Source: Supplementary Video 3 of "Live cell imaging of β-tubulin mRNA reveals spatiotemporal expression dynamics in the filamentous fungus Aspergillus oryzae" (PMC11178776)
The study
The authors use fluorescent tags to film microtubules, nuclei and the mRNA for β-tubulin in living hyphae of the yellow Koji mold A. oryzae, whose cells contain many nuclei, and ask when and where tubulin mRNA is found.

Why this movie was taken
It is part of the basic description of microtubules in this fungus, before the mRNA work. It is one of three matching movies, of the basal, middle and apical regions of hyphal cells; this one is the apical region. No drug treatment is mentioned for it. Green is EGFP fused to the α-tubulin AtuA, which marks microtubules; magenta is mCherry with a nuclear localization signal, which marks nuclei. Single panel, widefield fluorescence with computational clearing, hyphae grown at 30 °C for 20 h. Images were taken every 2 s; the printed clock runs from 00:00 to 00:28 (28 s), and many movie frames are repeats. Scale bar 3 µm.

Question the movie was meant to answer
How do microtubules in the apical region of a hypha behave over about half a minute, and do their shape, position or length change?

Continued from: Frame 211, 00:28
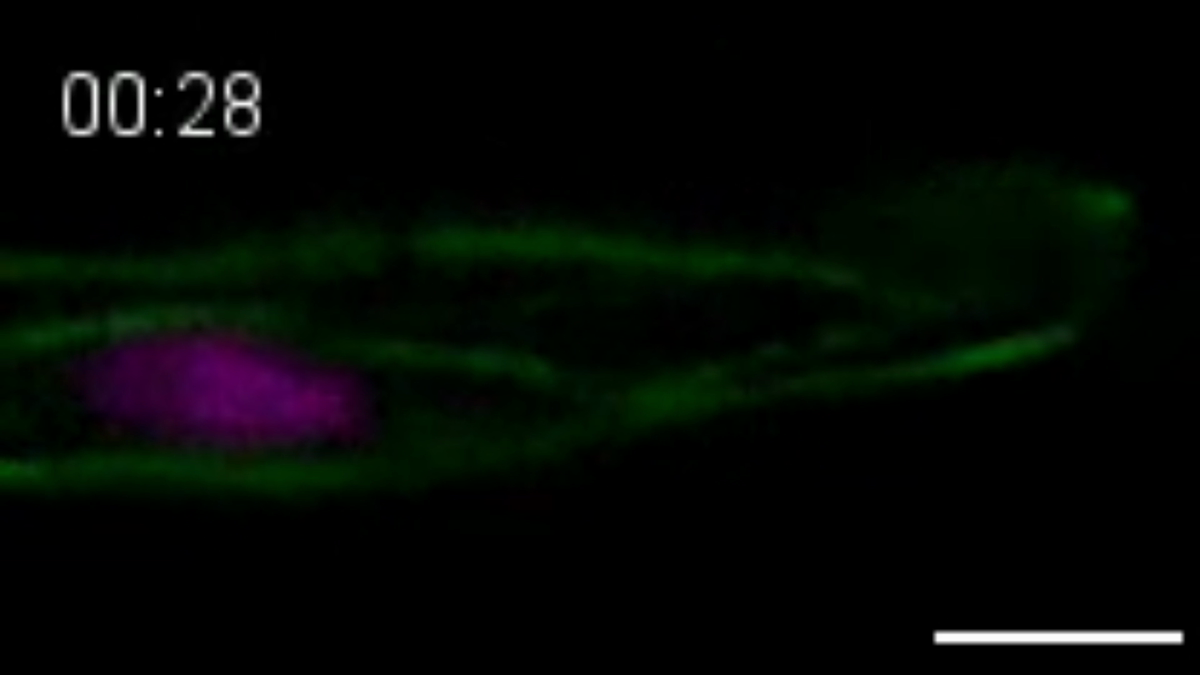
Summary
In this interphase hyphal tip, long microtubules run past the nucleus toward the apex, forming tracks that probably serve motor-driven transport. Polymerization at their tipward ends extends them into the apical dome. The flank microtubule jumped about 0.9 µm by 00:02, probably partly by coming into focus, then advanced with pauses, gaining about 1.5 µm from 00:04 to 00:16 (roughly 8 µm/min). By 00:08 its overlap with another microtubule had opened into a fork. The shorter branch then gave the clearest growth: its end gained roughly 3.5 µm between 00:08 and 00:28 (about 10 µm/min on average), with a pause before 00:24. The longer branch reached AtuA signal at the apical cortex by 00:20, faded by 00:24 and lay only as fragments at 00:28. The opposite flank track lost about 3 µm of its clear length in the dome between 00:04 and 00:10, then extended and bent inward by 00:22, briefly crossing the longer branch. Several sudden losses were better explained by microtubules tilting through focus. The main tracks persisted, and the nucleus drifted no more than about 0.2 µm.

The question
The movie answers the question partly. Apical microtubules clearly change shape and position: the crossing at 00:06 is a fork by 00:14, and the opposite flank track is straight at 00:14 but bent inward at 00:22. Length increases are well supported, best by the shorter branch at 00:14, 00:22 and 00:28, whose end advances repeatedly at a speed near that of growing microtubule ends in *A. nidulans* (mean 7.3 µm/min, PMC3967960). Shortening is not established. The strongest candidates are the opposite flank track's retreat between 00:04 and 00:10 and the longer branch's loss after touching the cortex, because catastrophe at the tip is normal in *A. nidulans* (PMC3967960). But the first dimmed in its middle before its end, and the second left AtuA at the cortex and later dimmed near the crossing as well, so movement in depth fits as well or better in this single widefield plane. One hypha over 28 s cannot give catastrophe rates, or show whether apical microtubules differ from middle or basal ones.

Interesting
First, AtuA concentrates at the apical cortex, and the site changes: near mid-apex at 00:06 and 00:14, toward the opposite flank at 00:22 and 00:28. Microtubule ends may be contacting different cortical sites, perhaps polarity-marker clusters such as TeaA, which growing microtubules deliver to the tip in *A. nidulans* (PMC4860496). Confidence is high for the change, low for the cause. Fast z-stacks with labelled EB1 and TeaA homologues would test this.

Second, the shorter branch grows about 3.5 µm in 20 s while the apex stays within about 0.2 µm over the whole movie. Microtubules may extend much faster than the hypha, repeatedly exploring the dome. Confidence is moderate, since AtuA haze marks the cell edge poorly and tip growth below about 0.4 µm/min would be missed in 28 s. Longer movies with a cell-wall or membrane marker could measure both rates.

Third, a dim gap in the opposite flank track stays just ahead of the nucleus throughout. It could be a stable rear end of one microtubule beside another, or a processing or depth effect. Confidence is low. Unprocessed confocal stacks, γ-tubulin labelling and photobleached marks could distinguish these.

